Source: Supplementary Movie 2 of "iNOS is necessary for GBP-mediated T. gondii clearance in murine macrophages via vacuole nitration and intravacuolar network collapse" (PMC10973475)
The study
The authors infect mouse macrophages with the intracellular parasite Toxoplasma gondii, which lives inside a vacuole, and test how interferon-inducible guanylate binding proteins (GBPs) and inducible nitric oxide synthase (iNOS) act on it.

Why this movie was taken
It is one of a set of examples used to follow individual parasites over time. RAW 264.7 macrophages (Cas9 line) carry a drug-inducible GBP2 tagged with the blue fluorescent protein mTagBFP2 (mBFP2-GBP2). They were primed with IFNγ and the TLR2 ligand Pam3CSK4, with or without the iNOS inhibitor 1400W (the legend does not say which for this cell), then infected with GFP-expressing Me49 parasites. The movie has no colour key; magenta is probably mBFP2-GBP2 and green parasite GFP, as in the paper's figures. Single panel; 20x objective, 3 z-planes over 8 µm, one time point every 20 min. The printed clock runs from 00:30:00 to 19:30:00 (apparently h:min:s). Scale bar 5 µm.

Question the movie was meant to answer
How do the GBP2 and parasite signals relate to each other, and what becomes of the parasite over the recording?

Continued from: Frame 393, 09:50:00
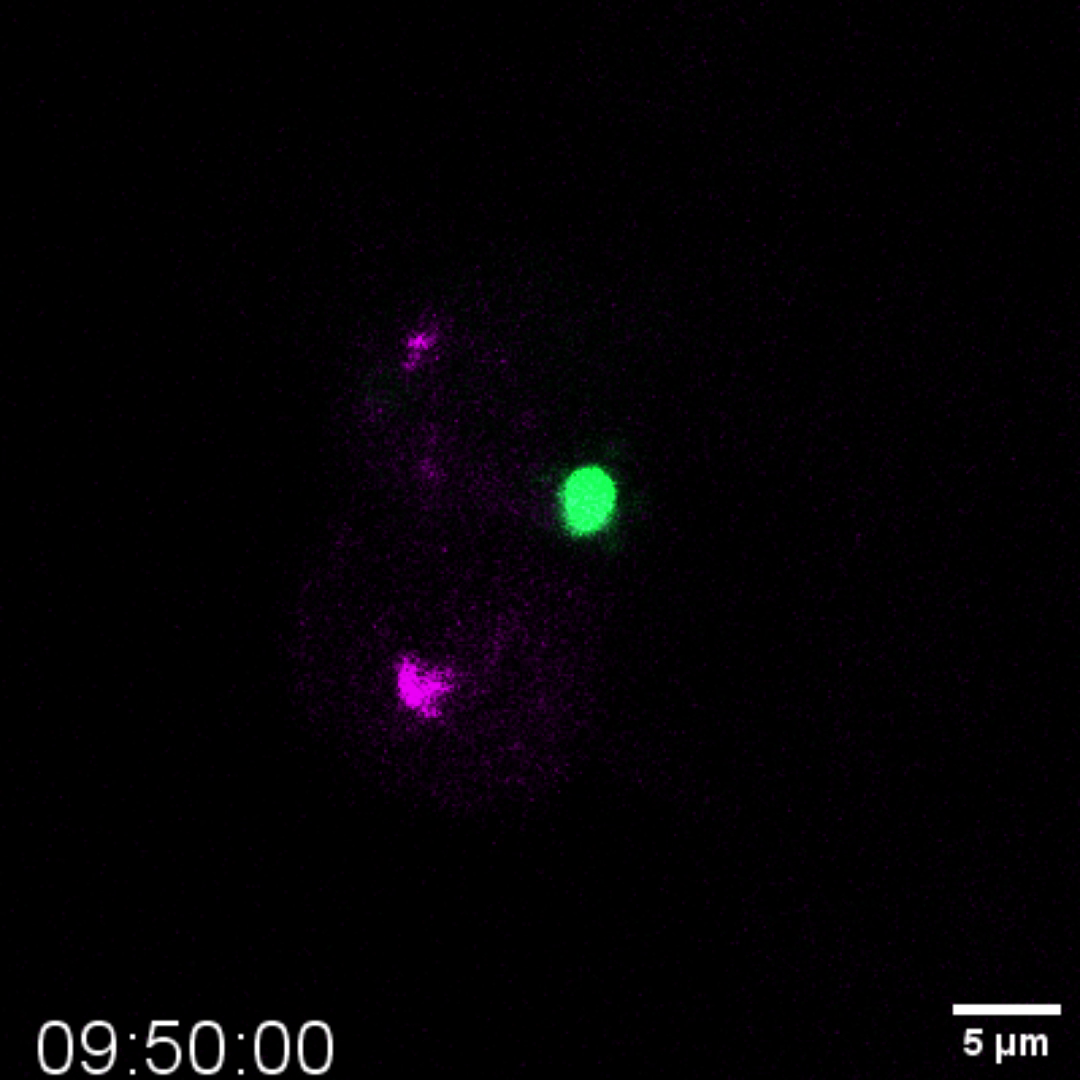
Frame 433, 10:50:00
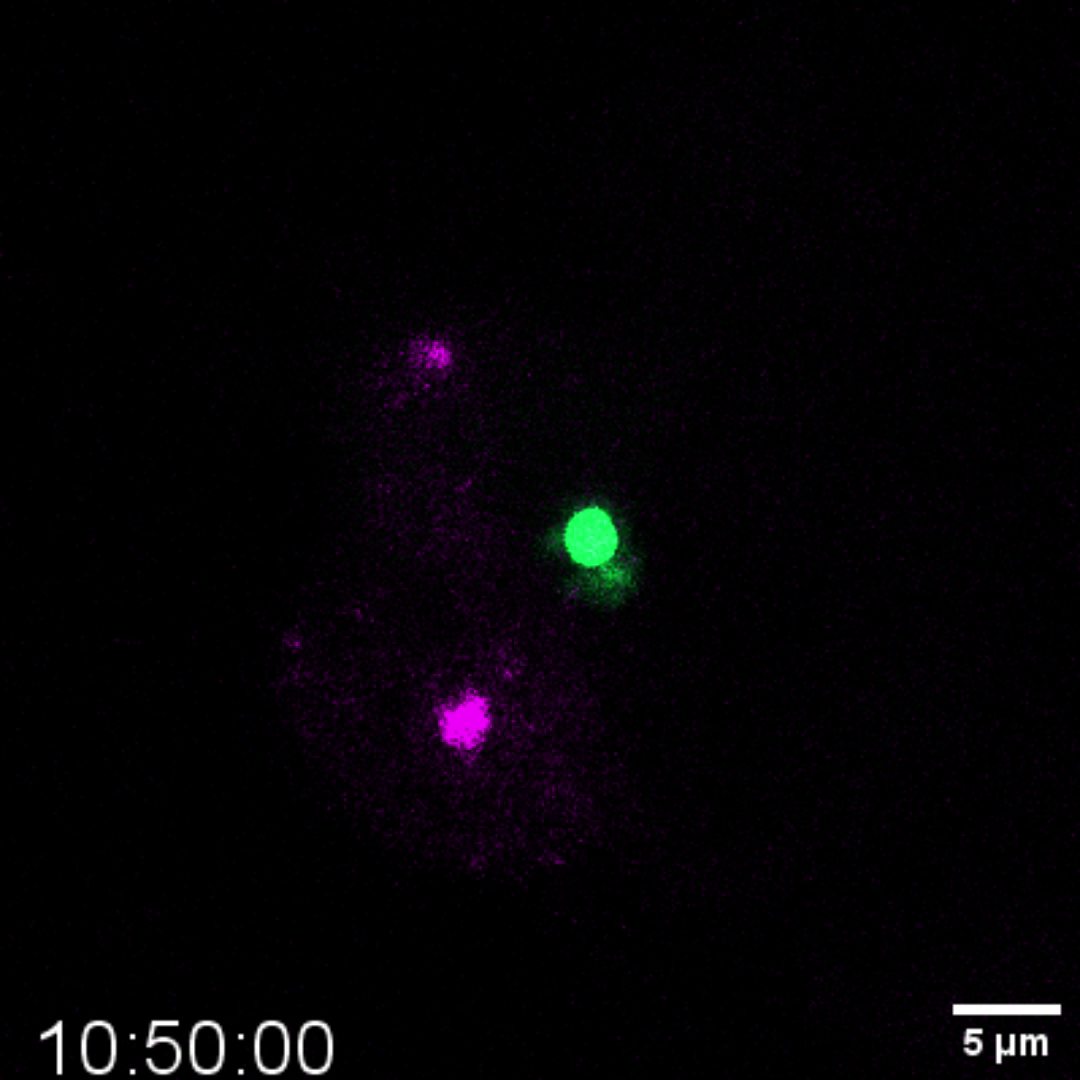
The bright parasite holds its place between the two macrophages without replicating or acquiring a clear GBP2 coat. It shifts only about 1–2 µm per 20 minutes and alternates between a rounded outline and a wedge nearly 4 µm long at 10:30. Turning in place explains that better than lasting damage-related rounding. By 10:50 its main body is a strong, sharply edged disc about 2.5 µm wide, but a dim GFP lobe now lies against it, opposite the small spur seen at 10:10. The lobe could be its own out-of-focus end, another parasite or shed cytoplasm; the still-bright body argues against extensive leakage.

The faded parasite's GFP patch is still just visible at 10:30, 2 µm from the small GBP2 patch, and is lost in the surrounding haze by 10:50, while the GBP2 patch persists. Meanwhile the diffuse GFP of the same macrophage stays close to its earlier level. GFP dwindling at the parasite but retained in the host cytoplasm fits a dead, permeable parasite in a macrophage with an intact membrane, though the patch could also have moved out of focus.

The old GBP2 body dims and blurs at 10:10, then recovers in 20 minutes, which points to focus rather than disassembly. It is compact and GFP-free over seven hours after egress.

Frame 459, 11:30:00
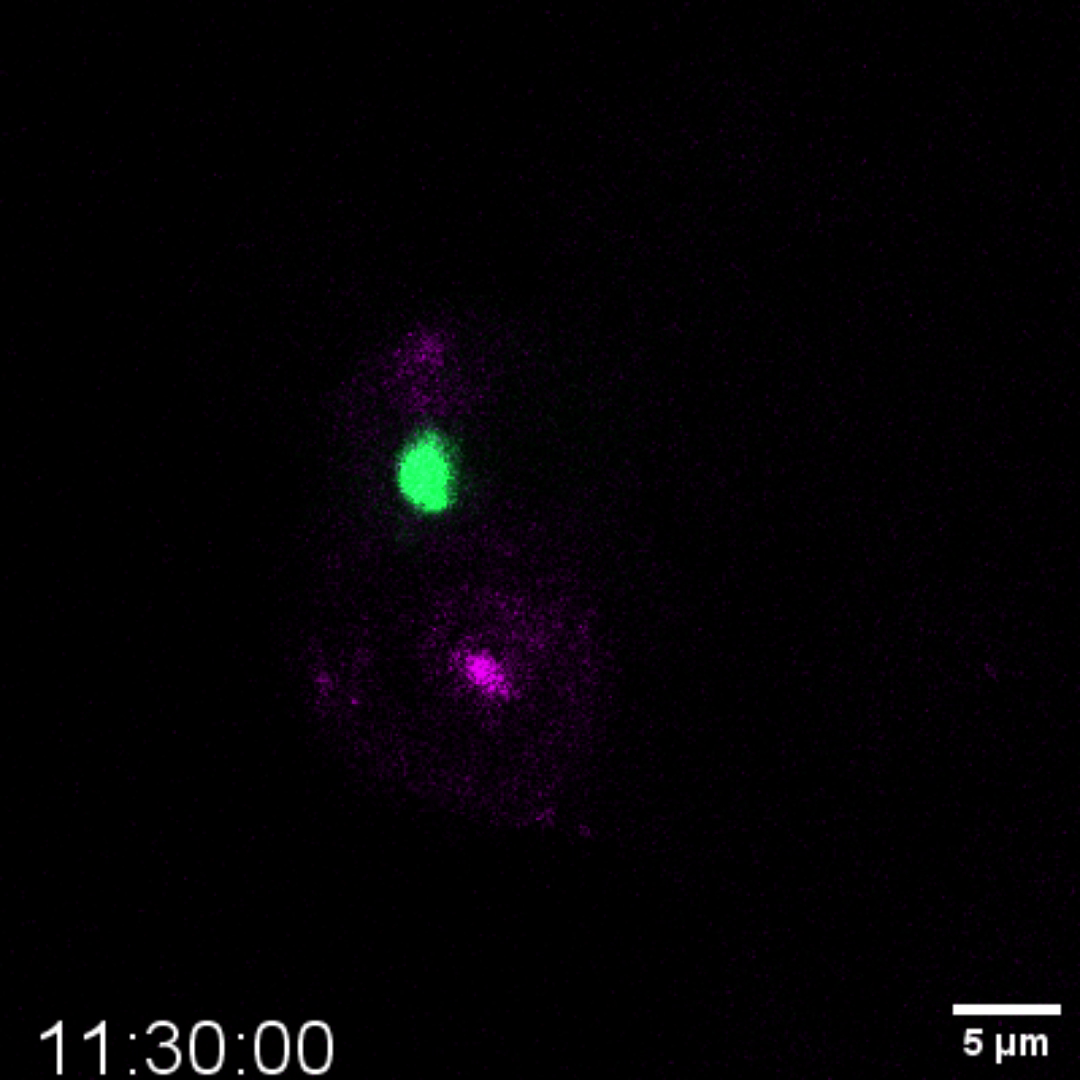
The bright parasite breaks from its long stay between the cells and relocates to the bridge joining the two diffuse GBP2 zones, still without a visible GBP2 coat. It moves only about 1 µm by 11:10, turning side-on as a half-moon nearly 4 µm long, then about 8 µm by 11:30. Neither GBP2 zone shifts with it, so gliding over, under or into the GFP-filled macrophage, whose margin it now overlaps, is likelier than being carried. Invasion is possible but cannot be confirmed, nor can exchange with another parasite. The dim GFP lobe is gone by 11:10 while the main body stays bright, which argues against ongoing leakage. The parasite looks intact and has not replicated. The macrophage's diffuse GFP is steady, so no further parasite has visibly emptied into it.

The old GBP2 body moves roughly 4–5 µm in each step within the neighbouring macrophage. By 11:30 it is dimmer and softer, as at 10:10. The small GBP2 patch in the GFP-filled cell also becomes diffuse, and the parasite's edge softens, so shared focus loss probably explains this better than disassembly or GBP2 spreading toward the parasite.

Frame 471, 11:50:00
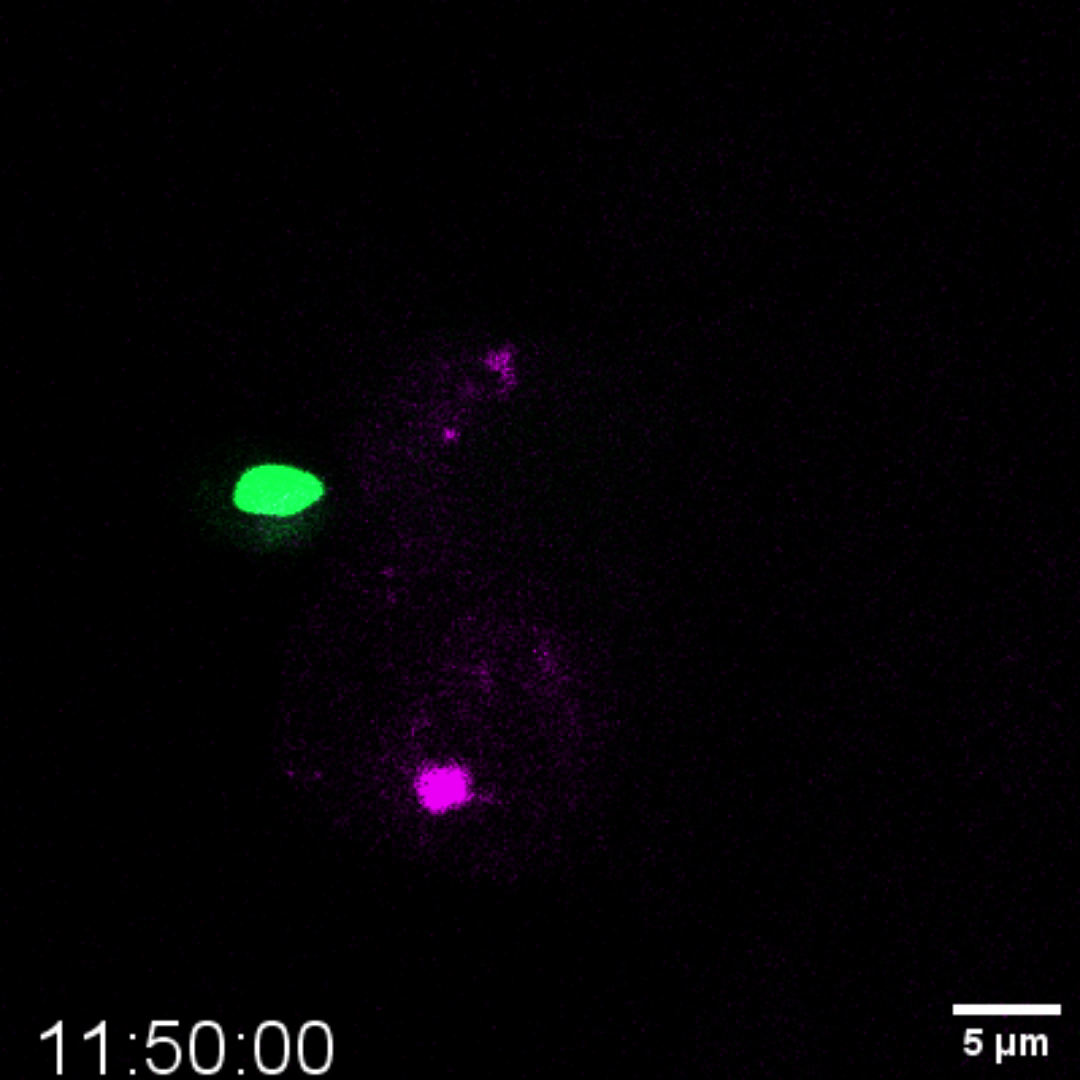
The bright parasite leaves the bridge between the two GBP2 zones and returns to the outside of the macrophages, again without taking or leaving a GBP2 coat. It moves about 7 µm in 20 minutes and lies just beyond both the diffuse GBP2 and the diffuse GFP, while the zones it left do not shift with it. Gliding over or under the GFP-filled macrophage therefore explains its visit to the bridge better than stable invasion, although exit from an untargeted vacuole is possible. It is now a sharp, very bright teardrop about 4 µm long, with no sign of lysis or replication. The dim GFP haze along one flank is probably its own out-of-focus part, but could be another parasite or shed cytoplasm. The macrophage behind it stays filled with GFP though the parasite has moved off, so that GFP is not glare from the parasite.

The old GBP2 body moves almost 6 µm and is again dense and about 2.5 µm wide, which confirms that its dimming at 11:30 was focus, not disassembly. Two small GBP2 puncta sharpen in the GFP-filled cell, well away from the parasite, so they are not evidence of targeting.

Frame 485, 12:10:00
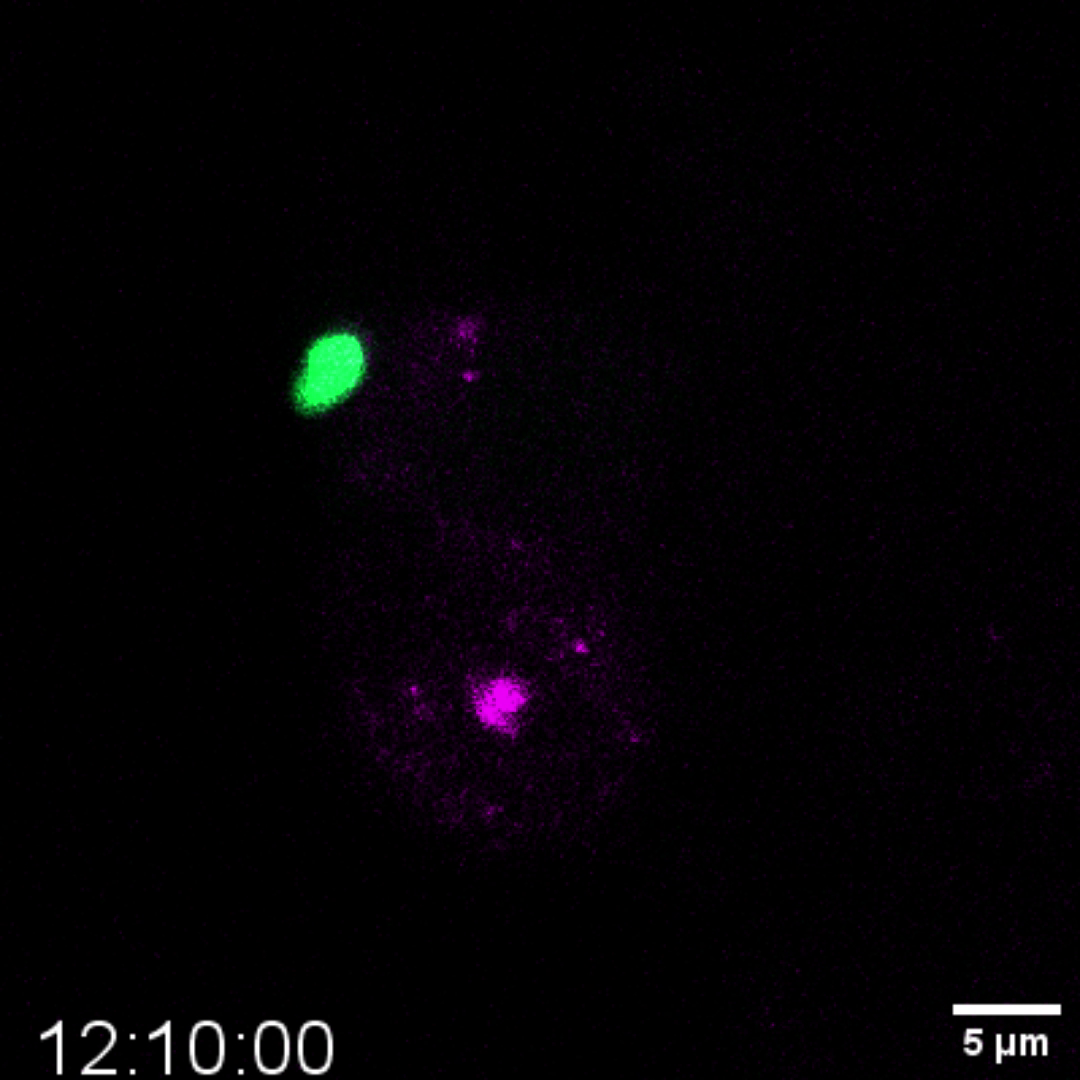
The bright parasite stays with the GFP-filled macrophage but keeps moving along its outside, still without a GBP2 coat. It travels about 6 µm and turns from lying across the margin to lying steeply along it, now against the edge of the smaller diffuse GBP2 zone. The small GBP2 puncta in that zone shift by roughly 2–3 µm, so cell movement could account for part of the displacement, with gliding or loose attachment probably supplying the rest. The puncta remain about 5 µm or more from the parasite, giving no sign of targeting. The dim haze along its flank is gone while the main body stays bright and about 4 µm long, which favours an out-of-focus part over leaking cytoplasm; its softer edge is probably slight defocus or tilt. The diffuse GFP inside the macrophage is unchanged.

The old GBP2 body moves nearly 5 µm toward the middle of the neighbouring macrophage, which itself shifts less, so transport within the cell probably contributes. It has a looser edge but remains dense and GFP-free, nine hours after the first egress.

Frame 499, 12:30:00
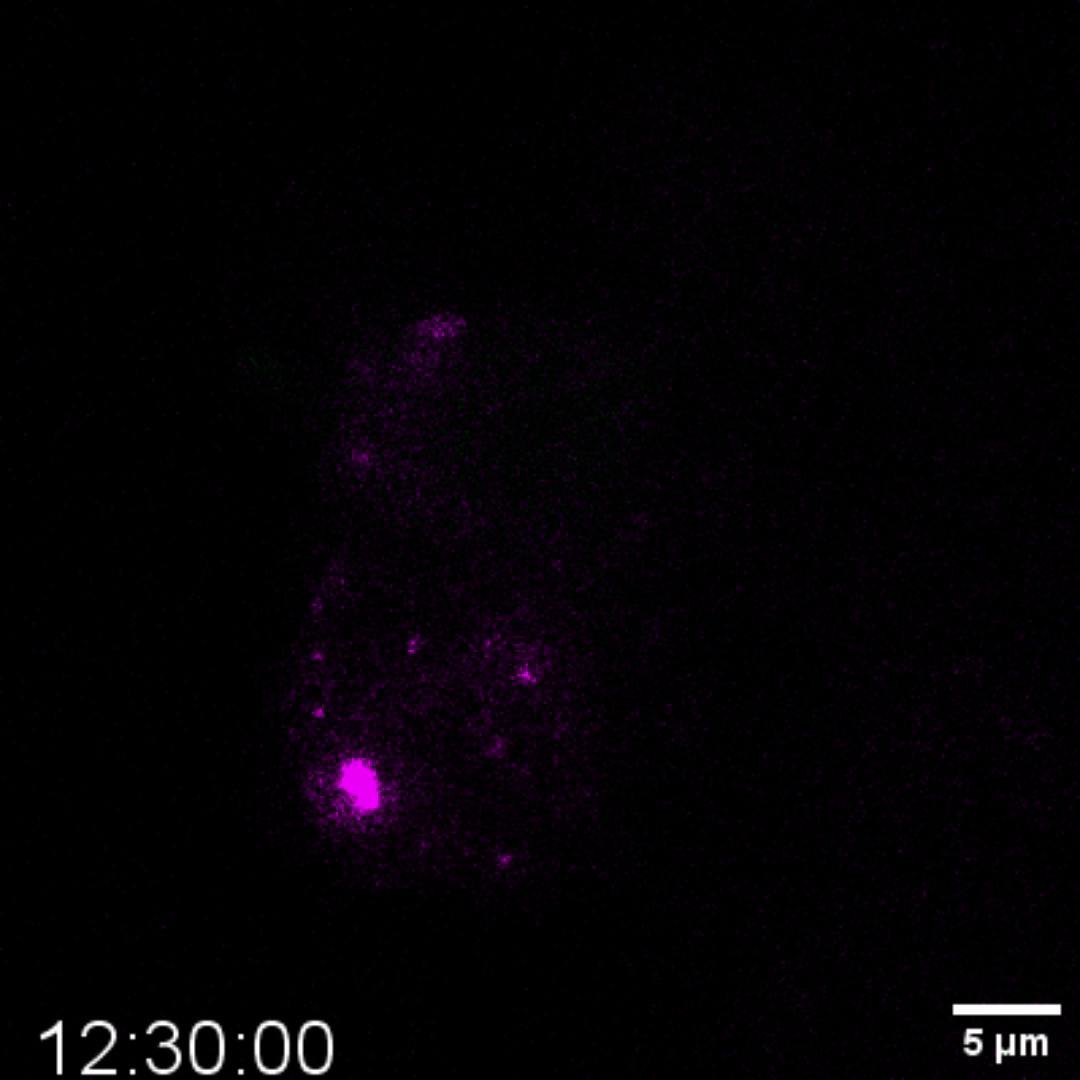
The bright parasite is no longer detectable beside the macrophages, and departure is likelier than killing. It was bright and intact at 12:10; 20 minutes later only a faint GFP spot remains, a few µm from its last position, off the margin of the GFP-filled macrophage. A tachyzoite can glide away or lift above the imaged planes well within that gap, and the spot may be a fragment or material it left behind. Sudden lysis could also disperse its GFP between frames, but no GBP2 coat came before and no GBP2 now gathers where it lay. Nor does the macrophage's diffuse GFP step up, as it did after the faded parasite emptied, so this parasite did not visibly release its cytoplasm into that cell. The old GBP2 body is sharp, so a general loss of focus cannot explain the disappearance, although the parasite alone may have left the imaged depth.

The neighbouring macrophage's diffuse GBP2 shifts about 3 µm toward the side where the parasite had been, while the old GBP2 body within it moves about 7.5 µm, ending near the cell edge. Transport within the cell therefore probably adds to cell movement. The body is dense and compact again, making its looser edge at 12:10 more likely tilt or focus than disassembly. Small puncta now lie along the same edge, without detectable parasite GFP, so they are not evidence of targeting.

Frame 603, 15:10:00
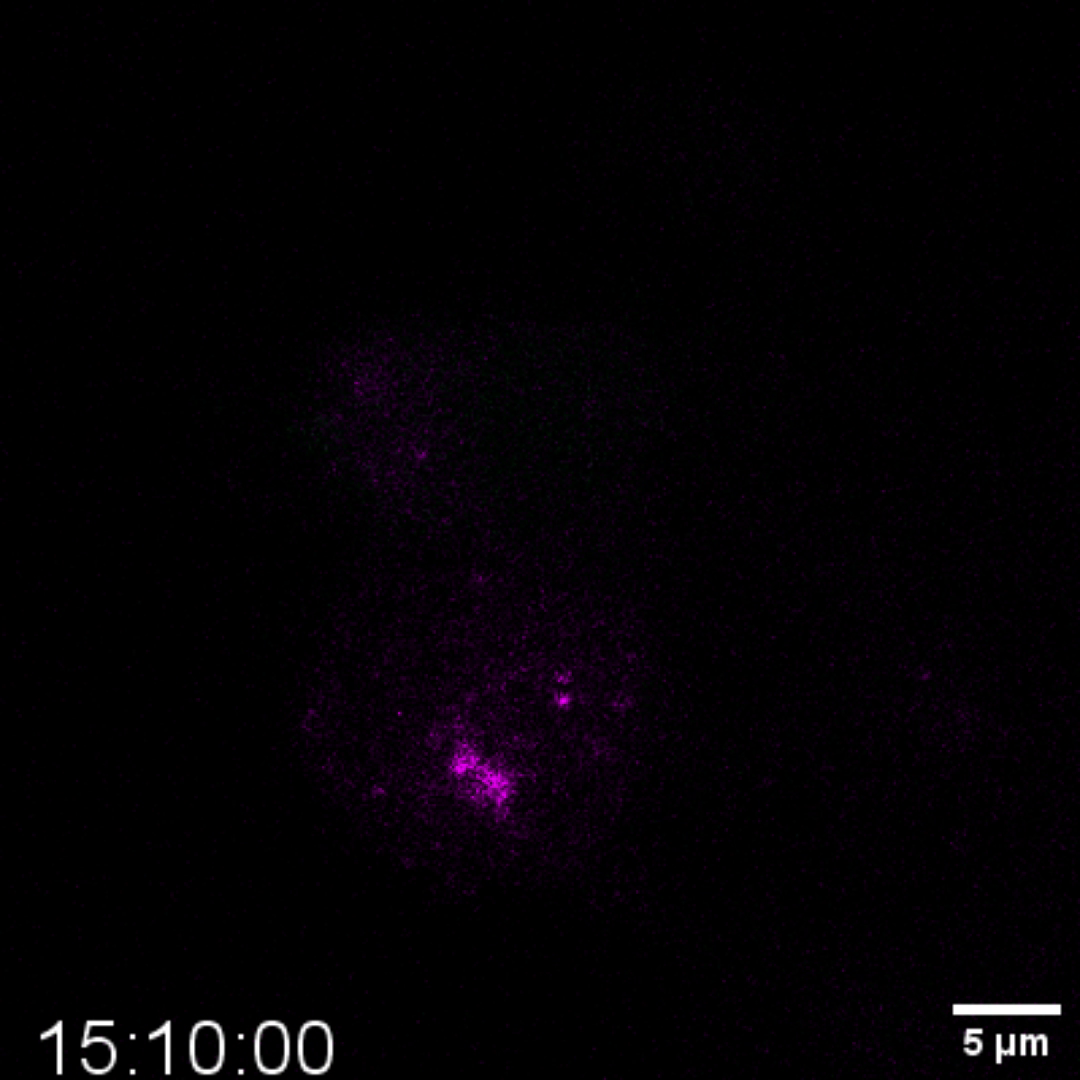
The two macrophages go on without a bright parasite, one holding free GFP and the other the old GBP2 body. No bright GFP parasite returns through 15:10, which supports departure over a brief focus change at 12:30, although unseen lysis remains possible. A faint GFP spot about 1 µm wide is visible in most frames at the GFP-filled cell's margin and moves with it, perhaps parasite material left on that cell. The diffuse GFP keeps a steady level more than seven hours after it appeared. A macrophage with a ruptured membrane should have lost such a small soluble protein, so this cell is probably still intact; diffuse GBP2 likewise persists in both.

The old GBP2 body stays dense and 2–2.5 µm wide through 14:50 as it travels along its cell's margin, probably carried by transport and cell reshaping. A smaller, fainter GBP2 patch appears beside it at 14:10 and by 14:50 is brighter and 4 µm away. By 15:10, twelve hours after the first egress, the body is about 3 µm farther inward, much dimmer, and loosened into two joined lobes about 3 µm long, which could be the body meeting that patch. Fragmentation or GBP2 release from membrane remnants is also possible. However, similar dimming at 10:10 and 11:30 reversed, and the body may simply lie deeper than the sharp puncta nearby. One frame cannot establish breakdown.

